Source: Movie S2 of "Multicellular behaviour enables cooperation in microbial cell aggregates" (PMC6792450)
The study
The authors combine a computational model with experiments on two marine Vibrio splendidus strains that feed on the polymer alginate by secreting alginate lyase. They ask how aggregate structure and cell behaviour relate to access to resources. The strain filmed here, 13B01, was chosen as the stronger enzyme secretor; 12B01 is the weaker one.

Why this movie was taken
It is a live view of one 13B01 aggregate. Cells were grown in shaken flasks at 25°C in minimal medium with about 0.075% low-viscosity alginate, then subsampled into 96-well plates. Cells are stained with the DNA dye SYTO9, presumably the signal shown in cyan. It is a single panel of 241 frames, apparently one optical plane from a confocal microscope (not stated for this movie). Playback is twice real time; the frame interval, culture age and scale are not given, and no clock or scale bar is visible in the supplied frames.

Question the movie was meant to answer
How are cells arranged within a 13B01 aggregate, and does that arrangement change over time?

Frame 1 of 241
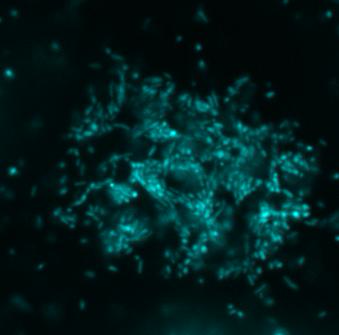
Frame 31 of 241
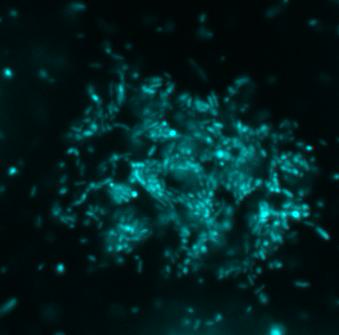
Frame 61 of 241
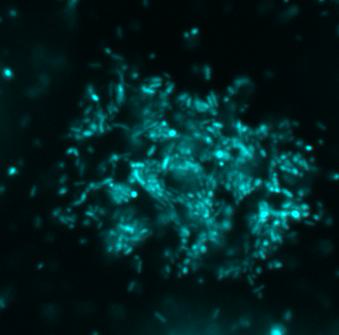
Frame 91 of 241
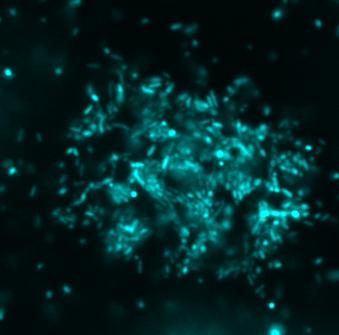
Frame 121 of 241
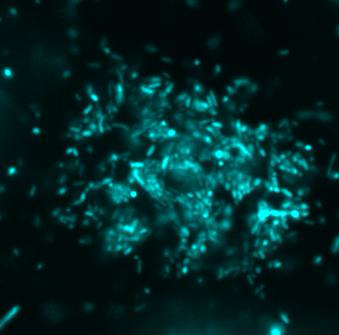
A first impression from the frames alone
Pockets stay free of wandering cells although free cells crowd the outside, so they may be gel-filled or closed rather than open channels. Frames: loose cells enter and leave the section around the aggregate throughout, yet no cell can be followed through a pocket, even where a pocket seems to reach the margin, and pocket outlines persist. Inference: if the pockets were open fluid connected to the outside, cells diffusing like those outside should sometimes wander in. Lasting emptiness could mean unstained alginate or matrix gel, closure above or below the plane, or necks too narrow for cells. A gel could still pass oligomers while excluding cells, which is a different kind of channel from bulk flow and bears directly on the channelling idea. Small pocket area and out-of-focus haze could also hide rare visits.

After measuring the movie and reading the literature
Free bacteria rarely enter a clump's dark gaps
Loose bacteria crowd around a filmed clump of marine bacteria, yet they appear in its dark gaps about thirteen times less often than their density outside predicts (62 sightings against 798), and what keeps them out is untested.

Vibrio splendidus 13B01 makes loose, crumpled aggregates. The source paper speculates that their dark gaps are channels that help detached cells, polymer and breakdown products to move. If cells travel there, free cells should be seen in the gaps.

First, what could not be shown. The cause needs a z-stack, labelled matrix and beads, which are absent. The test that could be run went against needing gel in this movie: in simulations where pockets are roofed and entered only through in-plane mouths, the observed emptiness over all pockets arose in 15-25% of runs with strict cell outlines (0-2.5% with looser ones) and in 35-73% for the open bay alone.

What is seen is a shortage of visits. Pockets of this one aggregate held 62 blob-frames where the outside density predicts 798, and 14 against 614 in the deeper parts. The pocket behind the dumbbell had 0 against 100, and a bay open in the plane 4 against 116, all near its mouth. The left-flank pocket was visited, 35 against 236, so the first reader's 'no cell' is too strong. None of 887, 1,294 or 261 matching masks in open fluid was as empty as these three pockets; small pockets are weak singly and one is not significant. Pasted cells were recovered in 98% of 261 trials.

Movie S1, same strain, agrees in 18 of 21 testable aggregates; three disagree, two of them with more cells than expected. The other two movies opened cannot test it.

Pockets freely open above and below are unlikely: 0 of 40 simulated runs per mask had so few visits. So the pockets are probably not freely open to whole cells over minutes. Closure by cells at necks or out of plane is the best single account. Gel remains possible: pooled Movie S1 visits were 34 against about 150 in the roofed model (0 of 8 runs as low), though one roofed model allowed the deep count in 1 of 8 runs. A margin of fewer visits lies outside the visible cells in both movies, but the nearest rim is not depleted. Sticky walls are disfavoured only weakly.

The paper does not report this count, and its modelled channels, equilibrated with the bulk, are not contradicted, because small molecules might still pass. The nearest result opened is that compact V. cholerae biofilms keep out invader cells; swimmers can also bore into biofilm. What is new is the count in proposed channels of a suspended aggregate, without a mechanism.

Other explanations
1. Closure by cells, no gel (about 50%). For: dumbbell pocket disconnected in plane at the strict mask; roofed simulations tolerate S2; slower cells (2 px per frame) make each empty pocket expected, P=0.80-1.00. Against: S1 pooled count; the bay is open in plane, though alone P=0.35-0.73.
2. Unstained gel or matrix (about 30-35%). For: S1 pooled count; depleted margin outside visible cells, 0.67-0.77 of steric expectation at 3-15 px in S2 and 0.61-0.85 at 4-16 px in S1. Against: never labelled; not required by S2; nearest rim not depleted (1.13 at 0-3 px in S2, 1.44 at 0-2 px in S1); the margin could be out-of-plane bulk. Isolated static cells in S1 lack the depletion (ratios 1.16 and above), but jitter and local density contaminate that control.
3. Sticky walls (about 10%). For: sticking lowers simulated visits; the paper reports frequent attachment. Against: 1 sustained gain and 0 losses near the aggregate, against 12-18 captures at 10% sticking; 2% sticking predicts only 5-7, and the step search was not validated, so this is weak.
4. Haze or missed detection (under 5% in S2). Against: 98% recovery. In S1 haze does cut occupancy from 407 to about 240 per 10,000, not tenfold.
5. Too few independent visits in 241 frames. True of single small pockets and of the roofed S2 model.

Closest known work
Nearest that I opened: PMC5569112 (passages): motile invader cells could not penetrate submerged V. cholerae Rg biofilms but invaded looser ΔrbmA ones. Same: a cell community keeps out free cells. Differs: surface biofilm, another species, genetic controls, no visible empty pockets. Left as new: a count showing that free cells seldom enter the visible dark pockets of suspended 13B01 aggregates, which were proposed to be channels for cells.
PMC6792450 (source, opened): same pockets, proposes cell migration through them, no count. 
PMC9273218 (opened, passages): bacilli swim in S. aureus biofilm and make pores; the opposite outcome. 
PMC11493405 (opened, passages): Vibrio cyclitrophicus dispersal on digested alginate; no pocket entry seen. 
PMC7746683 (opened, passages): review of suspended aggregates; no cell-entry measurement seen. 
PMC9112934 (abstract only): calcium-alginate gel suspends P. aeruginosa cells.

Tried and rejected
Rejected: drift, repeated frames, saturation; missed detection in S2; the literal claim that no cell enters any pocket (left flank 35 blob-frames). Downgraded: the steric equilibrium test looked decisive but ignores slow entry, and the kinetic runs removed the need for gel in S2. The first kinetic model conserved cells in 2D and exaggerates clumping; adding turnover outside gave similar P for the strict mask. Limits: simulated step (4.5 px per frame) comes from nearest-neighbour linking and is a rough estimate; S1 step was converted from an approximate scale and S1 had only 8 runs per model; cell masks were set by brightness threshold and results change with it; 18 of 21 is against an equilibrium, not a kinetic, expectation.

